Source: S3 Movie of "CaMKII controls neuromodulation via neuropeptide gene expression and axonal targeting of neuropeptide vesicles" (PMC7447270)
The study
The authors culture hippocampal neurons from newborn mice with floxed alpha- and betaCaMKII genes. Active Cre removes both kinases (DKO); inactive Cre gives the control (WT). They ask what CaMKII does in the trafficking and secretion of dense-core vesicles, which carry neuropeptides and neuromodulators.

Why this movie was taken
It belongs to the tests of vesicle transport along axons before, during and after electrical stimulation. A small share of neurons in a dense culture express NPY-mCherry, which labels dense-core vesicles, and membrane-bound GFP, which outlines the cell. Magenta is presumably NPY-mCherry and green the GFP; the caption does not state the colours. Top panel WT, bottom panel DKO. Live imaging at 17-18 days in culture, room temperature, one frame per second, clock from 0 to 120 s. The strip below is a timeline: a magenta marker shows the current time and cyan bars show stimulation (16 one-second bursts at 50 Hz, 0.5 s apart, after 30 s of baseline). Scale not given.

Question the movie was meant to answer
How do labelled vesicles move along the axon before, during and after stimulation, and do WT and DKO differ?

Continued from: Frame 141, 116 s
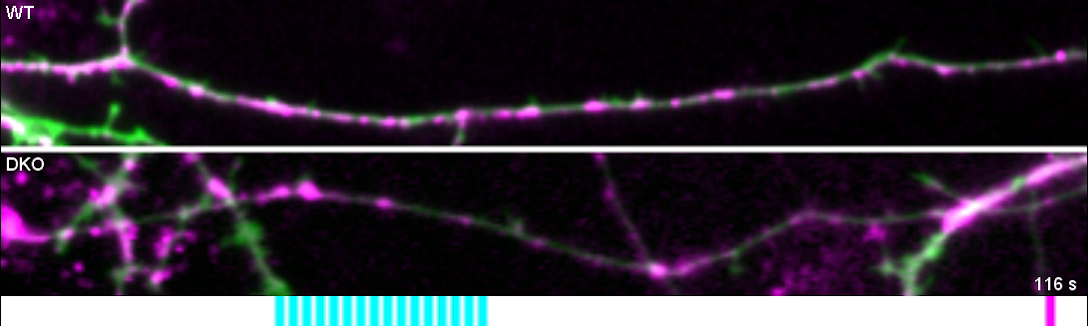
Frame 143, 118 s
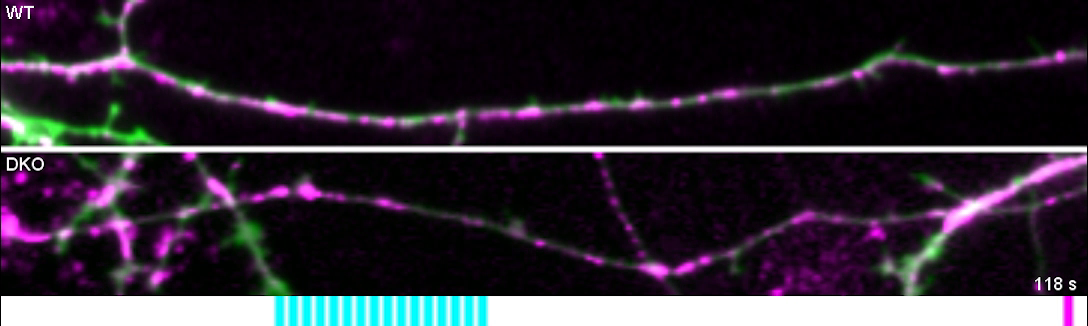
About 64 s after the bursts, WT motors bring the slow group on the far stretch up against the bright far punctum, still without lasting capture on the way. The NPY-mCherry group elongates outward at 117 s and lies against that punctum by 118 s, though the two are not fully merged. The residual punctum stays put and faint label still trails behind, so this pool probably moves as several vesicles with separate motor engagement.

In the DKO axon, the vesicle from the large deposit passes the first isolated bright punctum and protrudes beyond it by 118 s, while a second spot separates from the faint parked punctum farther along, on the junction side. In the thick process, the GFP-marked gap narrows as label closes in from its lower side, supporting reversible local movement rather than vesicle loss. Small puncta also reappear on the neurite above the junction, and the label beside the junction resolves into separate spots; refocusing explains much of this, so their dimming at 116 s was not evidence of release.

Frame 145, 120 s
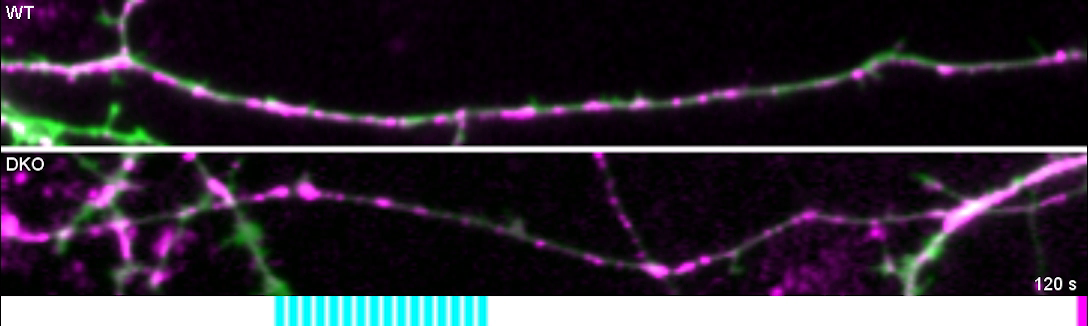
DKO motors carry two small puncta steadily the same way along the sparse stretch, toward the junction. One, which set out from the large deposit at about 109 s, is now clear of the first isolated bright punctum and moves toward the faint material ahead of it. The other leaves the outer part of a faint pair and reaches the small side protrusion by 120 s, probably the vesicle that ran the opposite way to that site a few seconds earlier and has reversed. Its partner and the bright punctum beyond stay put. The two cover similar distances each second, as expected for processive runs past a parked pool.

In the WT axon, label beyond the side-process junction gathers toward the bend and merges with the protrusion-side cluster, leaving faint cargo behind, much like baseline exchange.

Recording ends about 66 s after the bursts with mobile and parked vesicles in both genotypes. Neither axon shows lasting stimulation-locked arrest or acceleration, and CaMKII is not required for long directed runs, pauses or reversals. Smaller differences in speed, pausing or loading need many axons.

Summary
Kinesin and dynein presumably carry NPY-mCherry-labelled dense-core vesicles both ways along axonal microtubules, through and past a largely parked pool. In WT, one carrier left the far punctum at about 4 s, passed the stop beyond the bend at 11 s and rounded the bend at 15-17 s; its path can probably be followed on into the stimulation period. Fast outward carriers crossed the bend and passed the same stop at about 36, 73-74 and 99 s, while slower groups crept along the same shaft. Opposing carriers met and drew apart (28, 34 and 38 s). The sparser DKO axon did the same: a carrier travelled from the junction deposit to the thick process from about 10 to 54 s, through nearly all the bursts. Others stepped from the large deposit toward the junction between 3 and 97 s, with pauses and a brief reversal. Most clear DKO shaft runs went toward the junction or thick process; clear opposite runs appeared at 103-106 and 109-115 s. Large deposits and isolated bright puncta mostly stayed put. WT pools often dimmed as cargo visibly left, so transport explains much of that dimming; some secretion cannot be excluded.

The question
The movie answers partly. Vesicles moved, paused and restarted before, during and after stimulation in both genotypes. Carriers already under way kept going through the bursts, and neither axon showed a general arrest or surge. That is notable because other work describes arrest of moving vesicles on stimulation [PMC4341531], although the same study found no change in average speed in the vesicles it tracked. CaMKII is therefore not required for long directed runs, pausing or reversal. The DKO axon looked sparser with fewer carriers, but it was sparser at 0 s, and this is one axon per genotype. Net direction also differed between the axons, but the soma positions are unknown, so it cannot be read as anterograde or retrograde. Crowding makes identity uncertain where carriers cross bright puncta, and more so in WT. Many axons would be needed to test speed, run length, pausing or a modest stimulation effect.

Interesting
1. The WT stop beyond the bend kept a bright core while carriers passed it in both directions (11, 36, 42-44, 73-74, 99 s). This fits circulation with a low chance of capture at any one site, as described in flies and hippocampal neurons [PMC12772503]. I am confident of the passages; that the core is a tethered pool at a bouton is a guess. Synaptic markers and photoactivated single vesicles would test it.

2. Fast and slow WT cargo shared one track. On the far stretch at 96-118 s, a fast carrier moved about four times as fast as a loose group behind it, which slowed on bare shaft at 107-110 s and sped up again. Different motors, motor numbers or tethers could explain this. I am confident of the speed difference, not of its cause. Motor labelling with faster imaging would look for it.

3. DKO vesicles repeatedly passed or halted near the same parked puncta, one waiting from 35 to 51 s, mostly during the bursts, before going on. The wait could be activity-related, but similar pauses occurred without stimulation (about 15-26 s and 70-82 s), so confidence in that is low. Comparing pause rates in stimulated and unstimulated axons, with CaMKII rescue, would decide it.

